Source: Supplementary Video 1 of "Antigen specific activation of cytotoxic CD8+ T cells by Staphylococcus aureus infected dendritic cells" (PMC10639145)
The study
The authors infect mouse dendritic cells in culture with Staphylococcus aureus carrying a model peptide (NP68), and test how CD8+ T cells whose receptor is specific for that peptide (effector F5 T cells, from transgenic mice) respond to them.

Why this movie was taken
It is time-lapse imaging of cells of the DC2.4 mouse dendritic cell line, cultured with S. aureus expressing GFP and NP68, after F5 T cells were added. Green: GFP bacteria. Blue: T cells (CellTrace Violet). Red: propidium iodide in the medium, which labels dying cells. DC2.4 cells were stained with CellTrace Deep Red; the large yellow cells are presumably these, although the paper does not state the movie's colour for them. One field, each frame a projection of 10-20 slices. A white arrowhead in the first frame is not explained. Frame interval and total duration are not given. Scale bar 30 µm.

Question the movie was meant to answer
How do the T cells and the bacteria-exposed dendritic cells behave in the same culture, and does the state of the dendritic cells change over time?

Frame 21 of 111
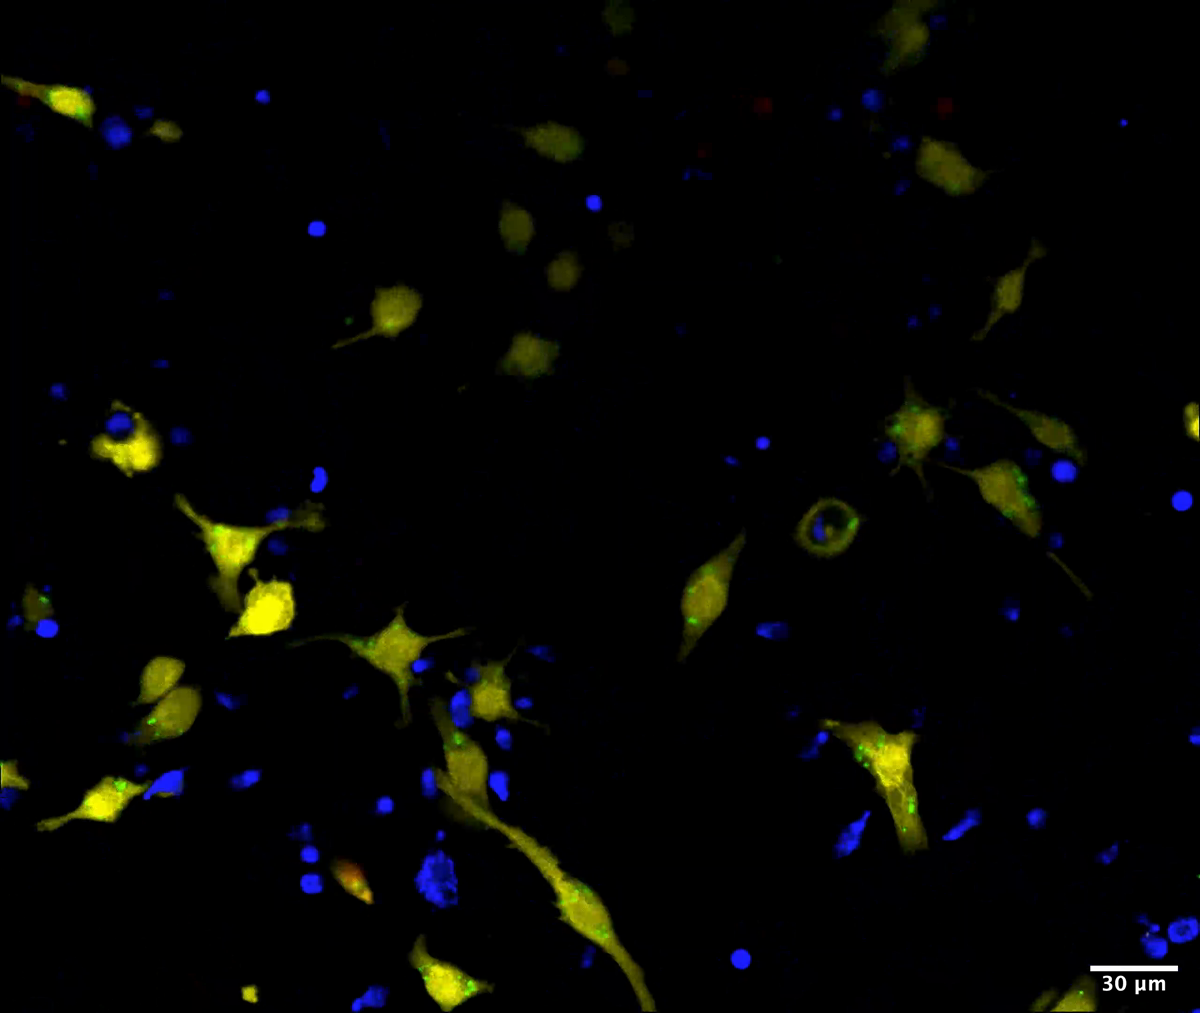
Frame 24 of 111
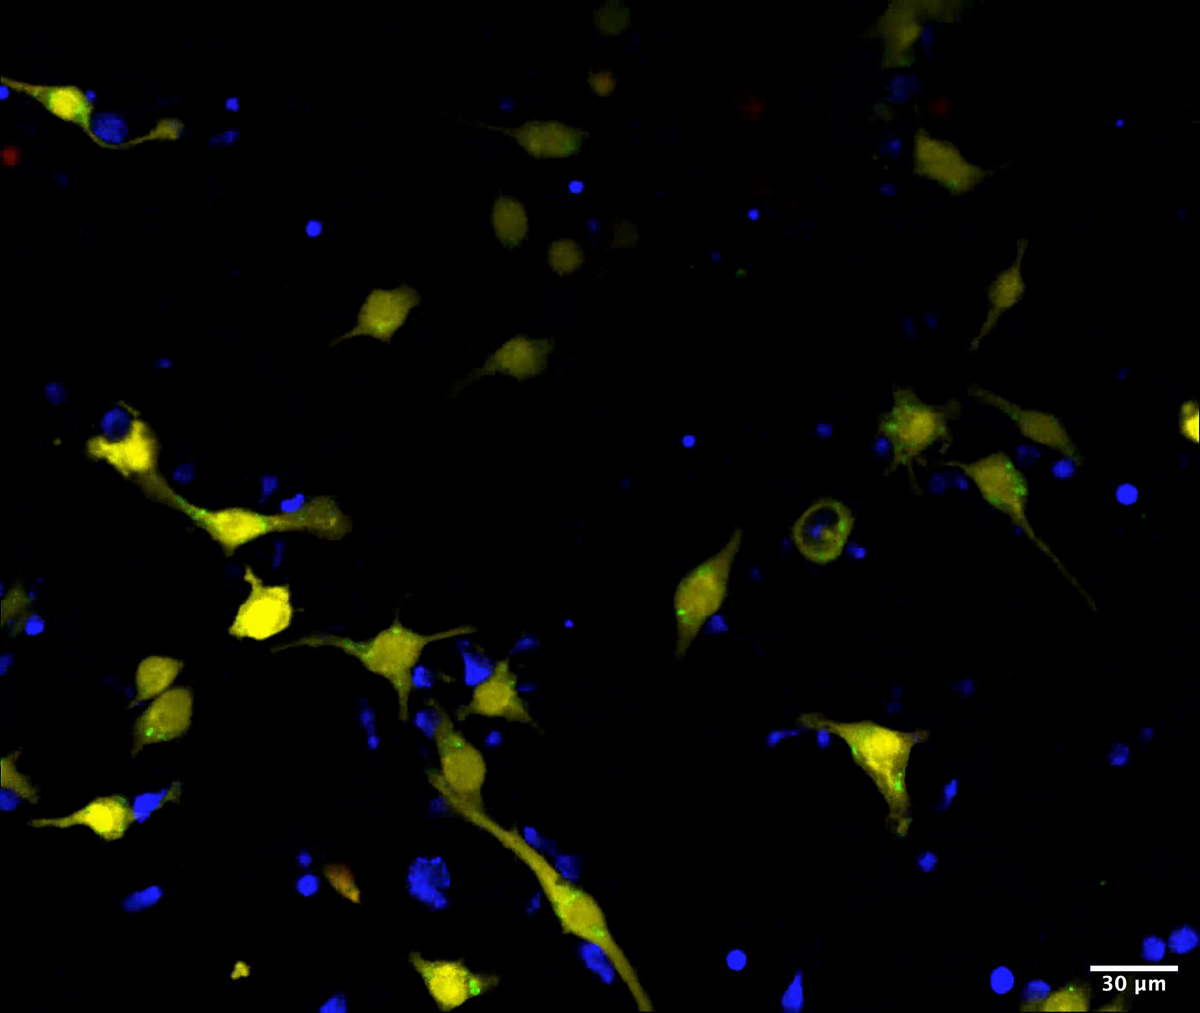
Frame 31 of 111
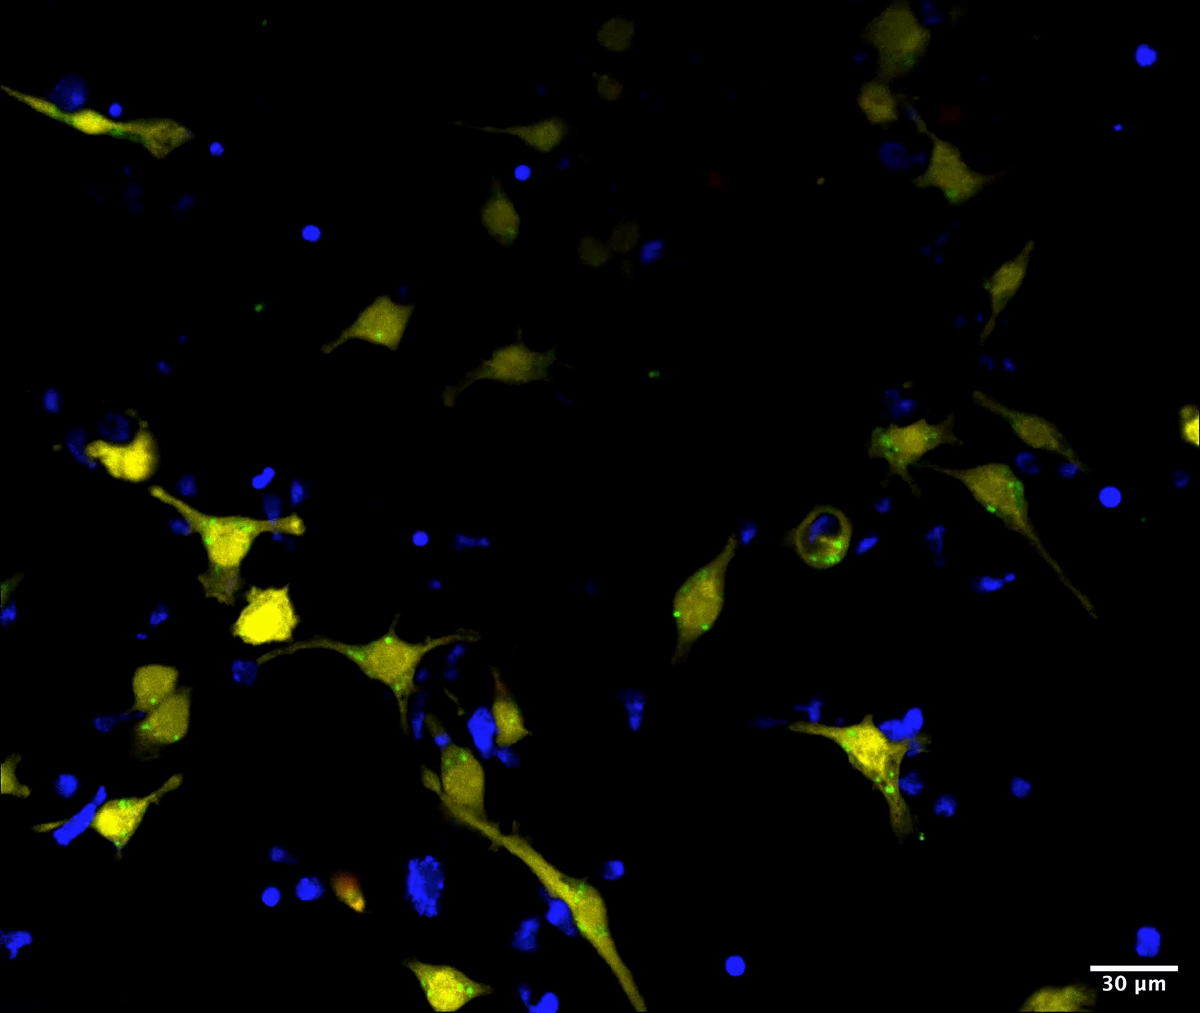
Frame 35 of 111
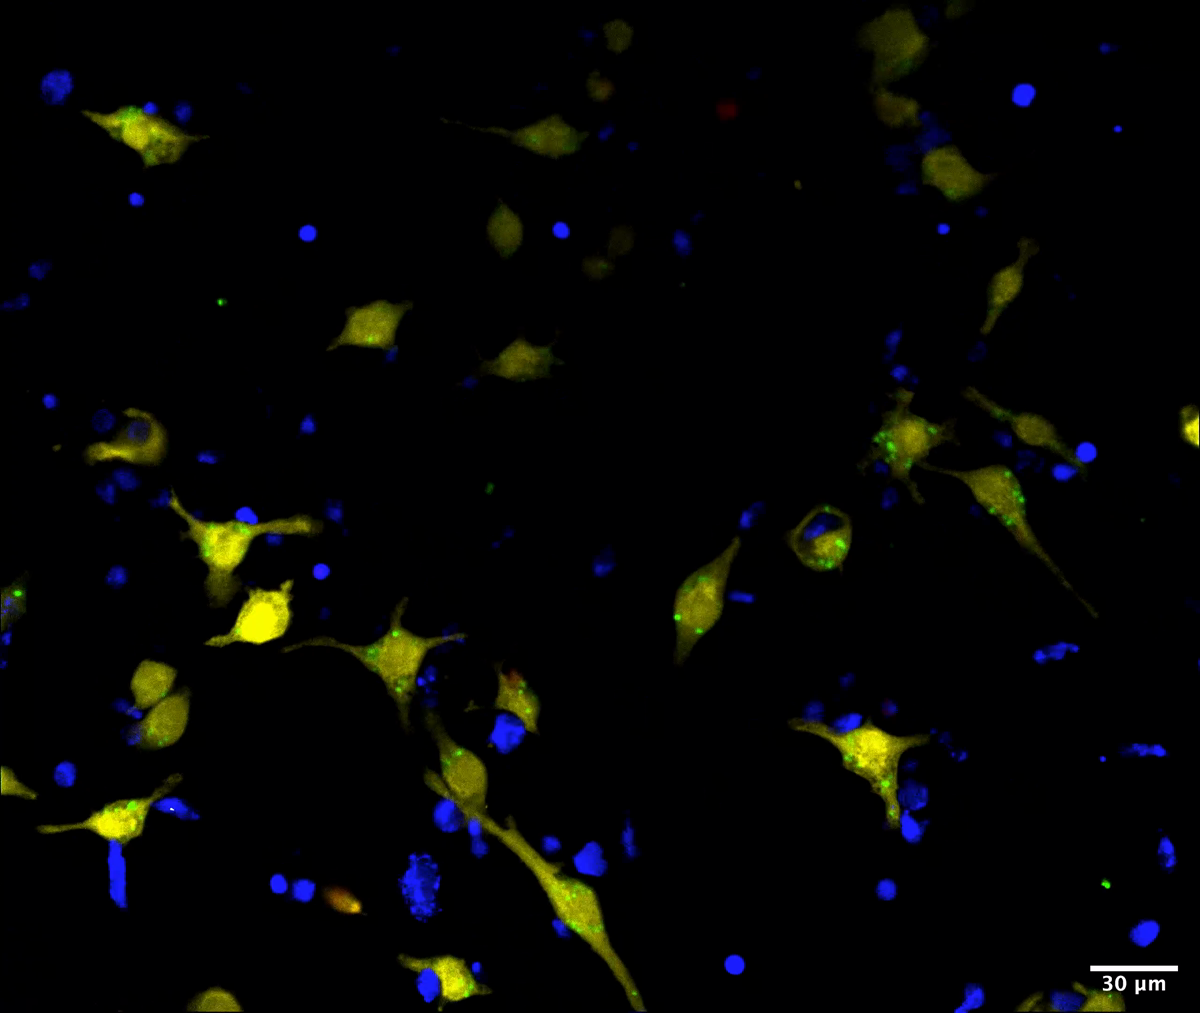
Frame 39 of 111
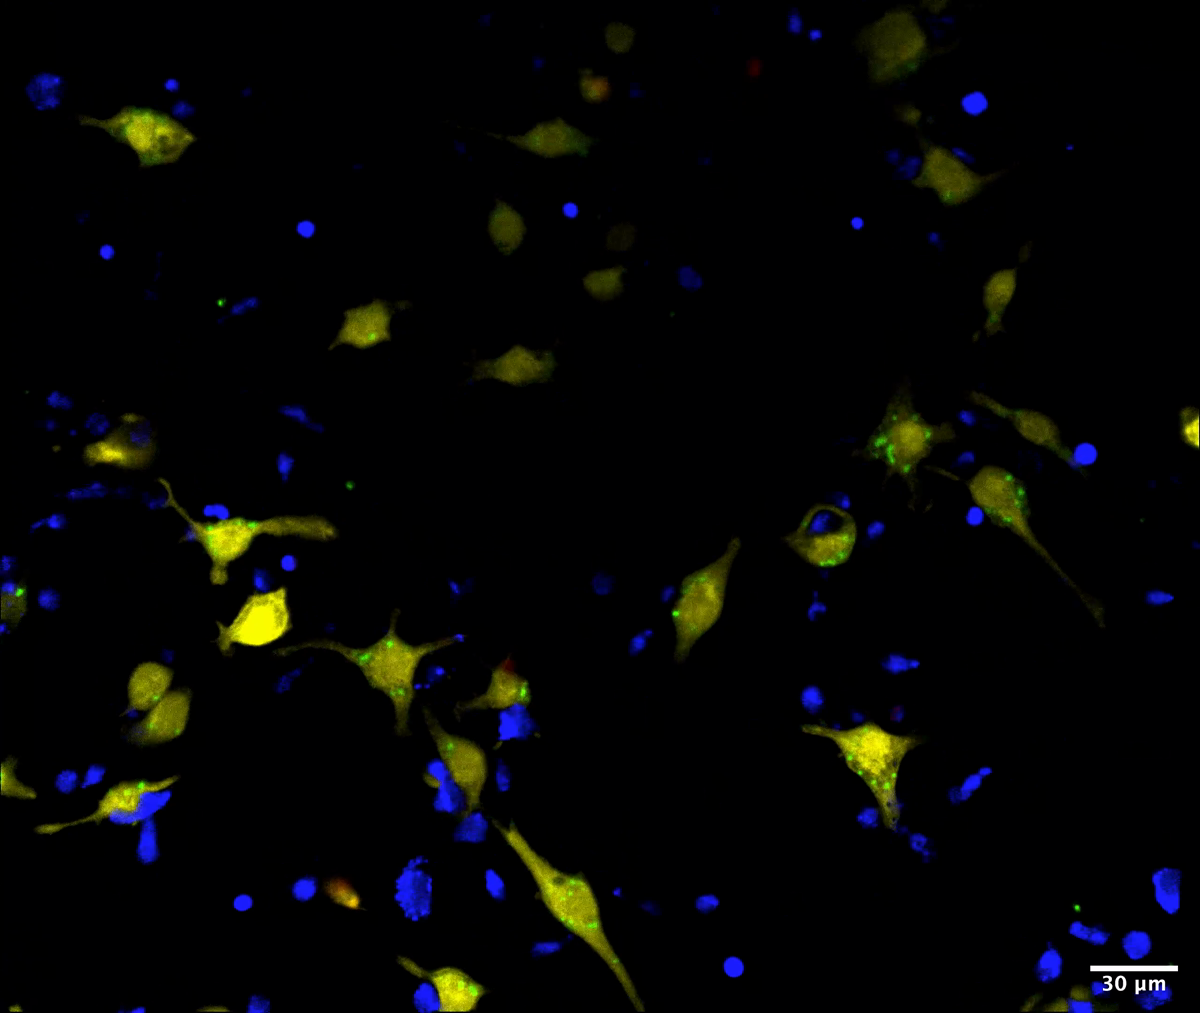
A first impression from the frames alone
A dendritic cell wraps into a ring around T-cell signal, opens, and becomes a compact, dye-excluding cell again. Seen: the cell is a thin ring around a compact T-cell signal by frame 21. It thickens, opens toward its upper edge (about 50-61), looks two-lobed (67-76), is a notched crescent by 84 and is filled in by about 92-111, without strong propidium entry. Inference: a T cell may have indented it deeply or been enclosed and then released or digested, as in emperipolesis, entosis or failed phagocytosis. If dendritic cells take in effector T cells, that could limit killing. The shape change is clear, but a projection cannot show enclosure, and the onset falls in the probable time gap before frame 21.

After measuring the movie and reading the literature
One dendritic cell temporarily wraps a T cell
In one movie, one infected dendritic cell formed a ring around killer T-cell signal for about 40 frames, opened, and became compact again without taking up death dye, but the flattened movie cannot show whether the T cell was truly inside it.

What cannot be tested comes first: the movie is a mean projection, so it cannot show whether the dendritic cell had cytoplasm above and below the T cell. Entry was not seen, release was not tracked, and there is no control movie. Everything below is one cell in one movie (1 of 1).

A dendritic cell carrying green bacteria, solid for 20 frames, is a ring at frame 21 with T-cell signal in its hole. The first reader's description holds. Blue stays in the hole in 45 of 46 frames to frame 66, changing shape and moving about 0.8 µm per frame, against at least 3.3 µm for free T cells. Neither cell takes up propidium iodide by a measure that flags stained objects. The rim thins from about frame 53 and is an open hook by 61-66; the host is lobed at 67-77, notched to about 92, then compact.

Several measurements go against a simple engulfment story. The ring appears across a discontinuity and the collapse falls on a smaller one. The host's summed yellow signal drops 62% at the first, recovers, drops again and recovers; six of seven other cells change by -28% to +15% there, but one doubles. I infer that part of the rounded cell left the imaged depth. The hole is not fully dark at frame 22 (21% of the rim). Another dendritic-cell edge was occupied by T-cell signal in 39 of 46 frames, so long contact is not special. After frame 66 blue changes sides, so the T cell's identity is lost.

Other cells look partly similar, but none repeats the whole sequence: a left-hand cell with T cells in notches and a cup, probably one cell and later propidium-positive, so wrapping is not reliably protective; an upper-left cell, late; and a neighbour around a mostly T-cell-free space.

The best reading is a deep cup or through-hole around a moving T cell (about 60%); full enclosure with release is about 20-25%, and the complete novel claim about 15%. Cause and consequence are untested.

The paper uses the movie for uptake and killing and, in the passages read, does not mention the ring; figure 4C shows a different cell, and the caption in Image_5 adds only 0-6 h. Killer lymphocytes inside tumour-cell vacuoles and CD4 T cells inside hepatocytes are known, so only the host type and apparent reversibility would be new. The original z-stacks would decide it.

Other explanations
1) Complete enclosure (live engulfment or emperipolesis) with release, about 20-25%. For: unbroken early rim, dark gap around a confined moving T cell. Against: no z-sections, entry unseen, tracer not conserved, release not tracked.
2) Projection or depth artefact (T cell above/below a ring-shaped cell, or a partial slice of a tall cell), about 10%. For: 62% reversible dye loss, onset at a discontinuity, and another cell also fluctuating. Against: blue stays bounded by the hole for 46 frames and the hole narrows to fit it (41-44).
3) Empty vacuole with chance overlap, about 4%. For: the neighbour's mostly T-cell-free space. Against: 45/46 occupancy.
4) Digestion, about 1%: blue stays near free-cell level to frame 66; later weakening is in an open notch.
5) A host being killed: possible at 67-77 when lobed, but it re-forms and stays PI-negative to 111; fate after the movie unknown.

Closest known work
Nearest opened: PMC3824662 (passages): killer lymphocytes inside tumour cells in an expanding vacuole with a 'trench'; internalised cells can be released intact but mostly die. Same: killer lymphocyte in a roomy space, host spared. Differs: tumour hosts, internalisation established. PMC7057271 (passages): hepatocytes enclose live CD4 but not CD8 T cells, shown by z-stacks and CQ1 time-lapse, retained over 22 h; it cites suicidal emperipolesis of autoreactive CD8 T cells in hepatocytes. Differs: host and T-cell type, proven enclosure, no early release. Not opened: reviews PMC6490704, PMC7247839. What is left as new: only the host type (a bacteria-bearing dendritic cell) and the apparent reversibility, from one cell. Ten title/abstract searches found no such report, which is weak evidence of absence.

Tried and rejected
Hole darkness as a test of enclosure: rejected, background is clipped to zero. Tracer conservation: the ring cell failed it (62% loss), suggesting depth truncation, though one of seven other cells also swung about twofold. Following the T cell beyond frame 66: rejected, discontinuity and change of side. Digestion: rejected. Unusually long contact as evidence: rejected, another DC edge was occupied 39/46. Automatic closed-hole timing: unreliable, so timing was read by eye. A first crop of the left cell missed part of it and was redone. Not possible here: z-sections, controls without peptide or without T cells, event rate over all cells (not counted).

